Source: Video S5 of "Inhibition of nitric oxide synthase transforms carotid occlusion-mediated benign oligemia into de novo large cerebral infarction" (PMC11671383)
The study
The authors tie off one common carotid artery in mice (UCAO), which lowers blood flow to that side of the brain, and test what happens when nitric oxide synthase is also blocked with a single intraperitoneal dose of L-NAME (400 mg/kg).

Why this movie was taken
It is part of the experiments on small vessels and clotting. A living BALB/c mouse given L-NAME plus left UCAO is imaged by intravital two-photon microscopy through a cranial window over the ipsilateral brain. Texas-red-Dextran fills the blood plasma (red). Rhodamine-6G labels platelets and leukocytes; its display colour is not stated. The opening frame is labelled 1 h after L-NAME+UCAO; the caption also names ~4 h. A seconds clock is printed, starting at 0 s; frame interval not given. Scale bar 100 µm. The movie ends with a still of brain slices, labelled ~24 h, stained with TTC, which colours viable tissue red and leaves infarcted tissue pale.

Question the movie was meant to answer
How do labelled platelets and leukocytes behave in the brain vessels at different times after L-NAME plus UCAO?

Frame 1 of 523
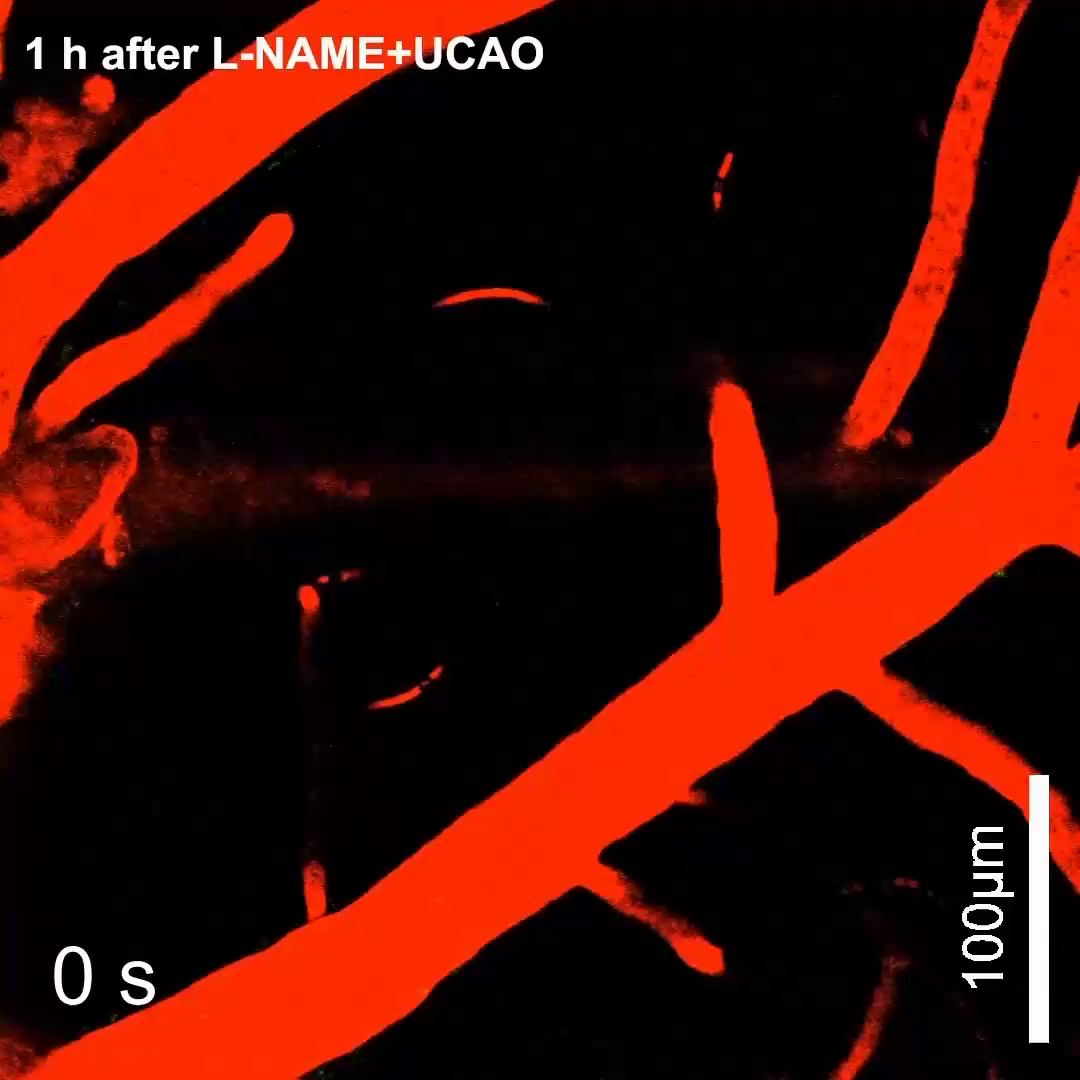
These are surface vessels and capillaries of a living mouse cortex, with Texas-red-Dextran marking the plasma inside them. Normally, endothelial nitric oxide relaxes vascular smooth muscle, restrains platelet activation and limits leukocyte adhesion, while collaterals through the circle of Willis can offset the loss of one carotid. L-NAME removes the nitric oxide and UCAO lowers the inflow, so the experiment asks whether platelets and leukocytes, marked by Rhodamine-6G, then stick to the vessel walls and obstruct the lumen.

At 1 h the larger vessels are still open to plasma. Dextran fills the trunk, about 45 µm wide, and its side branches from wall to wall, with no large dark plug or obvious labelled clump; only faint specks of possible Rhodamine-6G signal lie along some walls. The trunk is probably a venule collecting tributaries, but flow direction is needed to confirm that. Blood cells exclude dextran, so the mottling in one branch and the gaps in the thin capillary segments are probably red cells. The blunt branch ends and isolated capillary pieces most likely mark vessels leaving the optical plane rather than blockages. Filled lumens show patency, not perfusion: a single frame cannot tell whether blood is moving, and saturated dextran signal could hide small adherent cells.

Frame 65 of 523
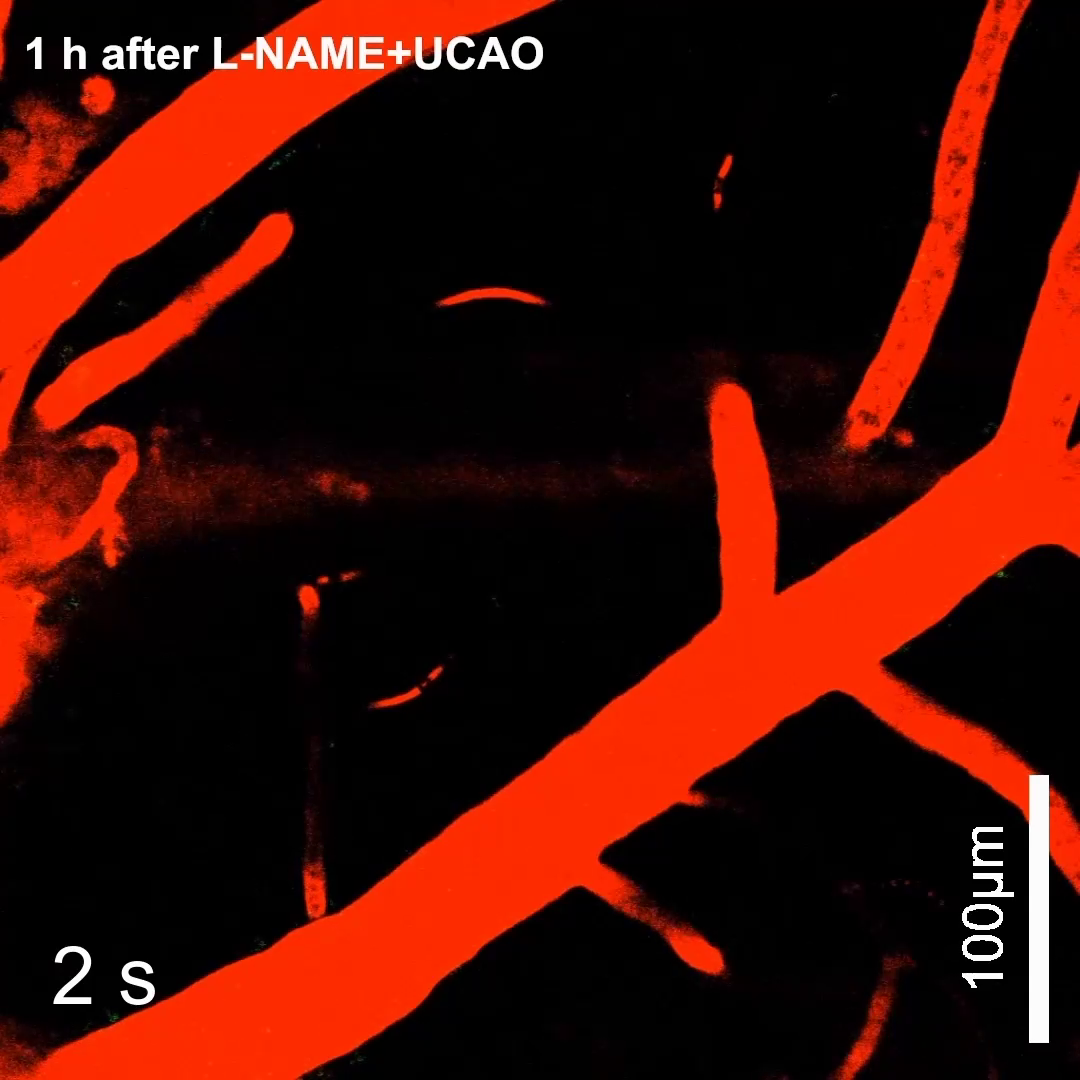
Blood is moving through several of these vessels at 1 h, so they are perfused as well as patent, but flow in the small branches looks slow. In the mottled branch the dark gaps, probably red cells excluding dextran, travel steadily away from the trunk at about 30 µm/s by the printed clock. In healthy mouse cortex even capillary blood usually moves at about 0.5–1.5 mm/s (PMC9191662), so inflow here is probably poor, although gaps near the wall may lag the centre.

In the short side branch near the upper vessel, a Rhodamine-6G-positive spot moves from the far tip toward the base at about 35 µm/s. A similar one, perhaps the same cell, reaches the base at about 50 µm/s near 2 s. They are probably platelets or leukocytes carried by flow. Brief spots also flash through the trunk, too fast to follow.

No labelled clump builds up and no large lumen narrows. The faint wall specks stay put, but several lie just outside the plasma column, so they may be perivascular cells or autofluorescence. Gaps in two short capillary segments hold still throughout; that could be stalled blood or a bend leaving the optical plane.

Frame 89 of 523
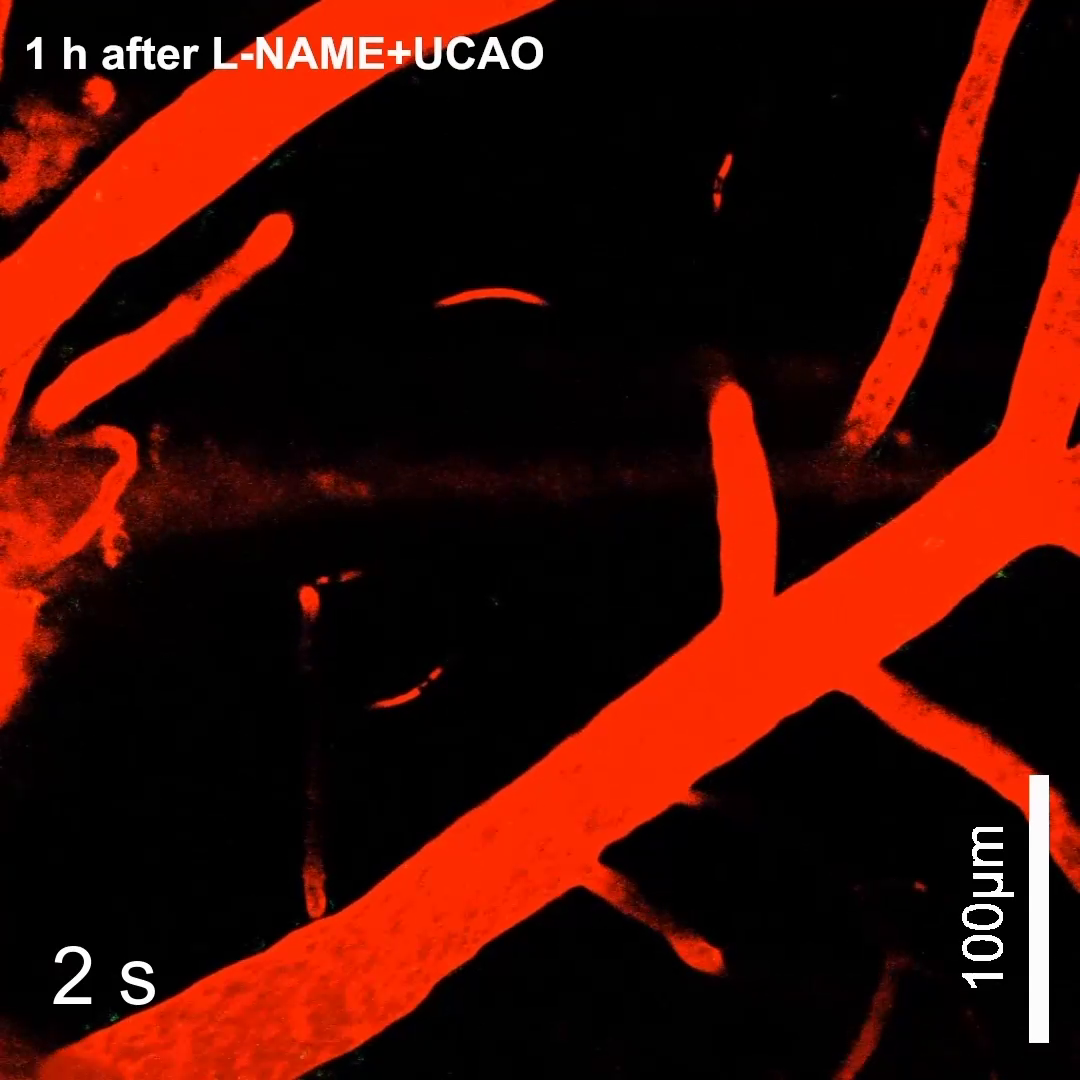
Red cells now show in the trunk, which still carries blood along an open, full-width lumen. Streaky dark gaps in its dextran appear abruptly at one end within the same clock second. A thrombus would be unlikely to form so fast without a labelled core or a narrowed column. More likely, red cells hidden by saturated dextran signal became visible as the plasma signal dropped slightly there, so a small focus or brightness change may contribute; a denser stream of red cells is possible.

Tiny bright specks also appear inside the trunk and upper vessel, probably passing Rhodamine-6G-labelled cells, with no sign that they stay or gather. The mottled branch keeps its slow, one-way procession of red cells, whereas gaps in two short capillary segments do not shift at all from 0 to 2 s. Slow or stalled capillary flow is plausible, but a vessel loop dipping out of the optical plane would leave an equally fixed gap. Brief stalls also occur in healthy mouse cortex, in up to about 3% of capillaries at any moment (PMC13334891), so neither can be attributed to L-NAME plus UCAO.

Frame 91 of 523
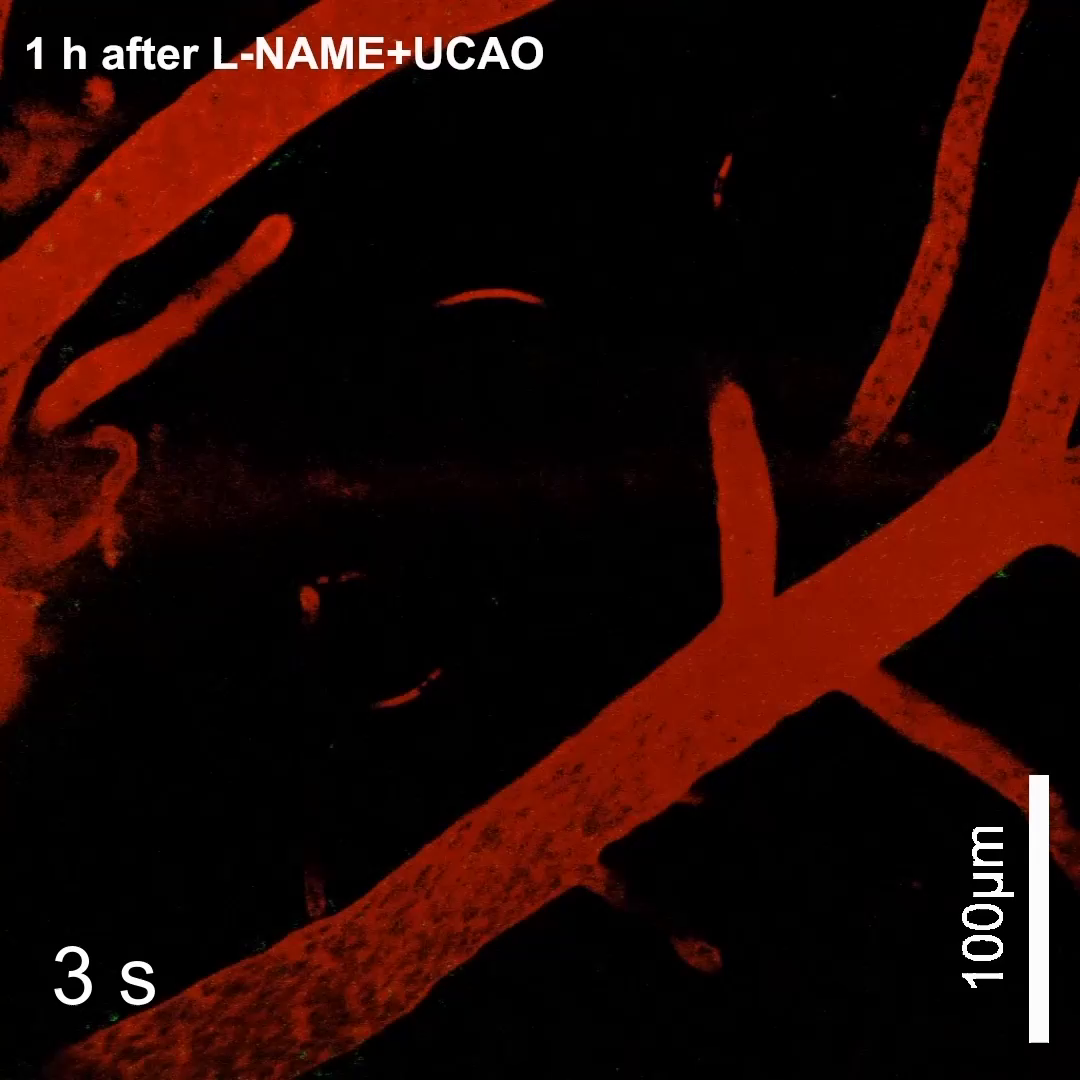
The vessels keep the same calibre and probably the same blood content; the drop in dextran brightness is not a physiological change. All vessels and the tissue haze dim together in a single frame, whereas plasma loss or a clot would be local, so the illumination, detection or display probably changed.

With less saturation, red cells become visible as streaky dark gaps through about half the length of the trunk. The darkest gaps lie about where faint ones were before the dimming, which favours the earlier idea of red cells unmasked from saturated plasma and weakens that of a denser red-cell stream. Holding position over so short an interval does not show stasis.

The faint middle of a small side branch and a thin vessel beside the trunk drop out of view, but without a labelled plug this is probably weak signal rather than occlusion. A bright speck in the upper vessel could be a platelet or leukocyte, but less than a tenth of a second separates these views, so nothing here can show adhesion or a capillary stall.

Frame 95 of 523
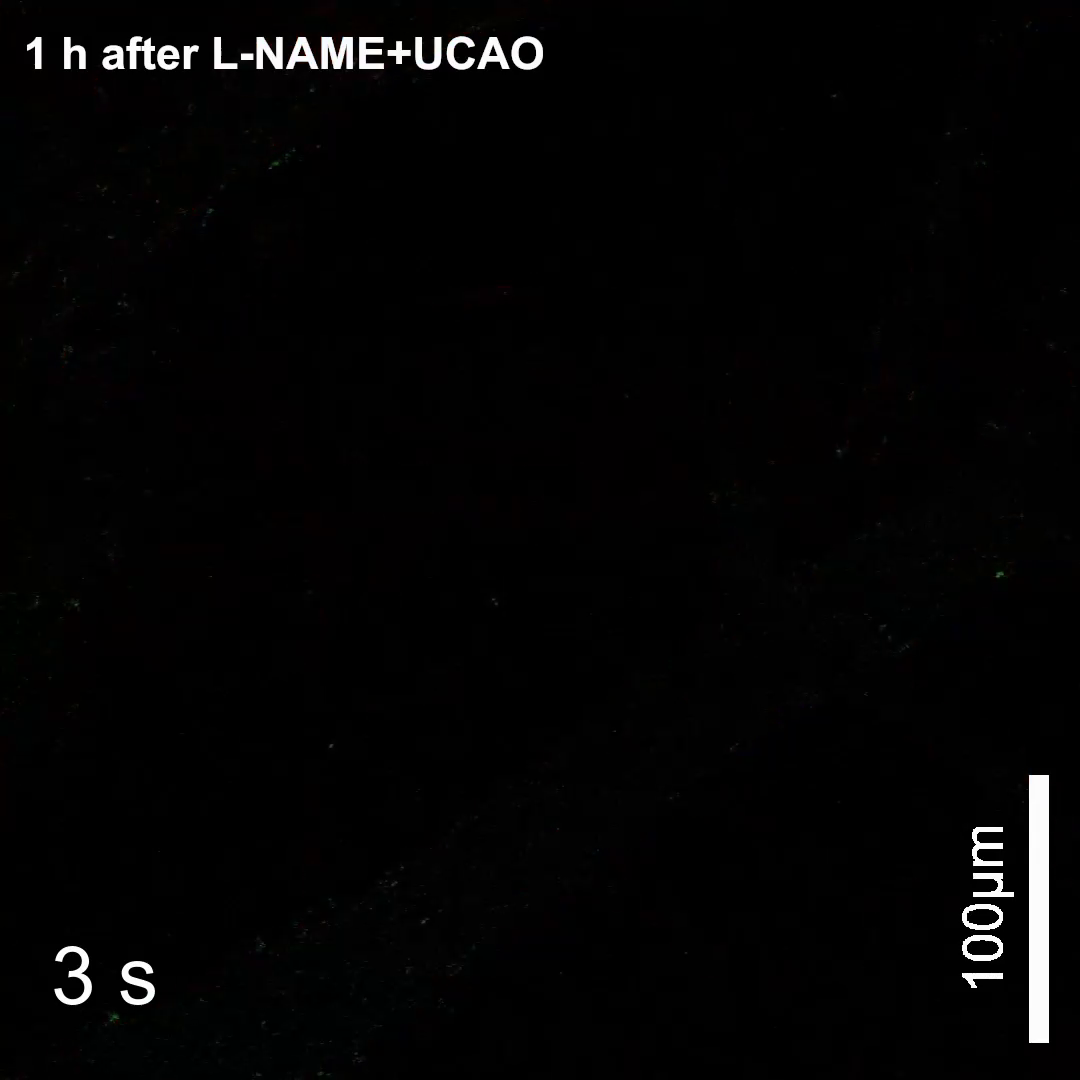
The vessels have probably not emptied. Blood could not drain from the trunk, branches and capillaries together within one clock second, and a clot would leave trapped plasma or a local gap. Dextran falls almost to nothing everywhere while the wall specks beside the trunk and upper vessel keep their places, so the plasma signal was probably faded or switched off in the display, with the dimming just before as its first step. The plane of focus seems unchanged.

The persistent specks therefore do not depend on dextran. They could be Rhodamine-6G-labelled cells at the wall, but autofluorescent perivascular cells or matrix remain possible. Fainter specks lie along parts of the trunk, too weak and changeable to call adhesion. With plasma no longer masking the lumen, no large labelled aggregate appears, which argues against a big thrombus here at 1 h, provided Rhodamine-6G is still displayed. Flow and the capillary gaps cannot be judged without dextran.

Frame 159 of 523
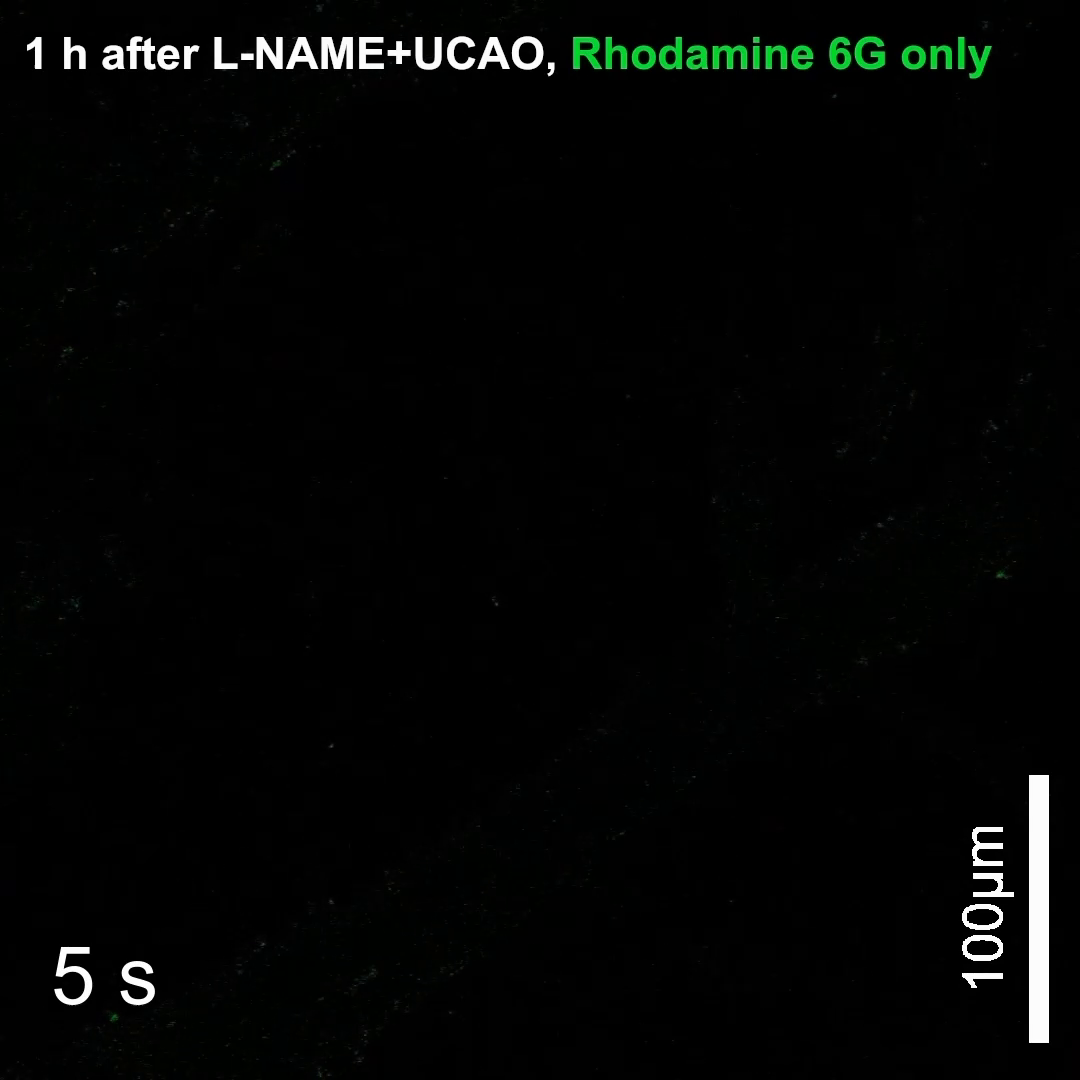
Few platelets or leukocytes are sticking in these vessels at 1 h, while labelled cells still pass through the trunk; no labelled clot builds between 3 and 5 s. The new "Rhodamine 6G only" label confirms that dextran was removed from the display and that the vessels did not drain. It also supports the earlier reading that no large labelled thrombus is present in this plane. Rhodamine-6G collects in mitochondria, so it marks platelets and leukocytes but not mature red cells, which lack them.

At about 3.6 s a cell roughly 5 µm across appears inside the upstream part of the trunk and is gone within about 0.15 s. An adherent or rolling cell would have stayed, so it was probably carried in free flow. Because such a cell is visible, adherent cells of that size should have been detected too.

A few specks hold their places throughout, at the trunk margin, by the upper vessel wall and in tissue away from the large vessels. Most are only about 2–4 µm across, closer to single platelets or small autofluorescent deposits than to whole leukocytes. Fainter grains in the trunk change from image to image and may be passing cells or noise.

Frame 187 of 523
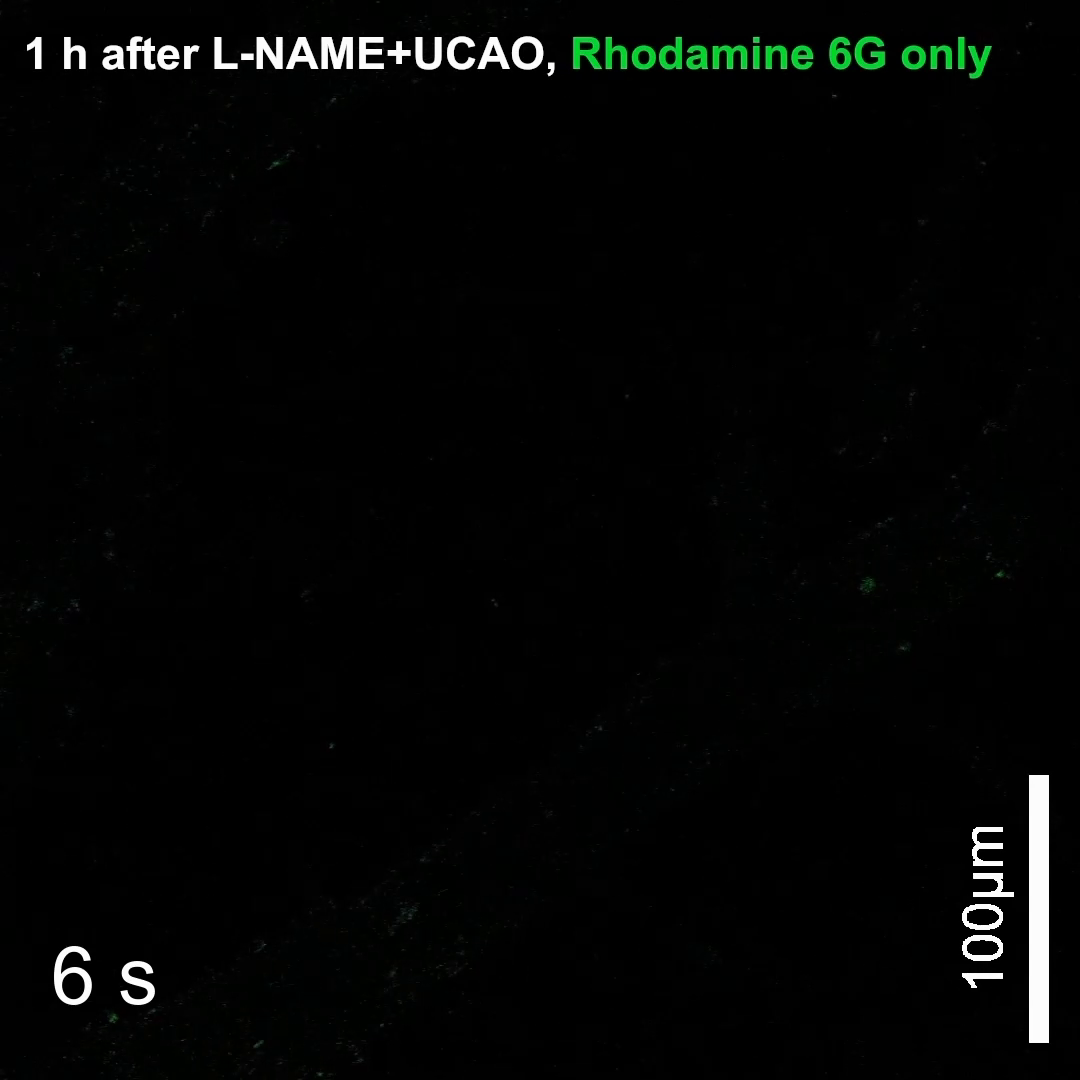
Another labelled cell probably enters the imaged plane of the trunk at 6 s, while the sparse adhesion seen at 1 h does not build up. A compact Rhodamine-6G spot about 5–6 µm across appears within the trunk lumen, clear of both walls, where nothing was visible just before. It is larger than the fixed specks, so a leukocyte partly in focus or a few clumped platelets fits better than a single platelet. It resembles the cell that crossed the trunk at about 3.6 s and left within 0.15 s, so carriage by flow is likely. The view ends too soon to give speed or direction, or to rule out a cell that has just stuck. A fainter, grainy patch farther along the trunk could be another passing cell, though it is closer to the background flicker.

The specks at the trunk margin, near the upper vessel and in the tissue stay put without enlarging. They are attached or extravascular, and none recruits a visible aggregate over this second.

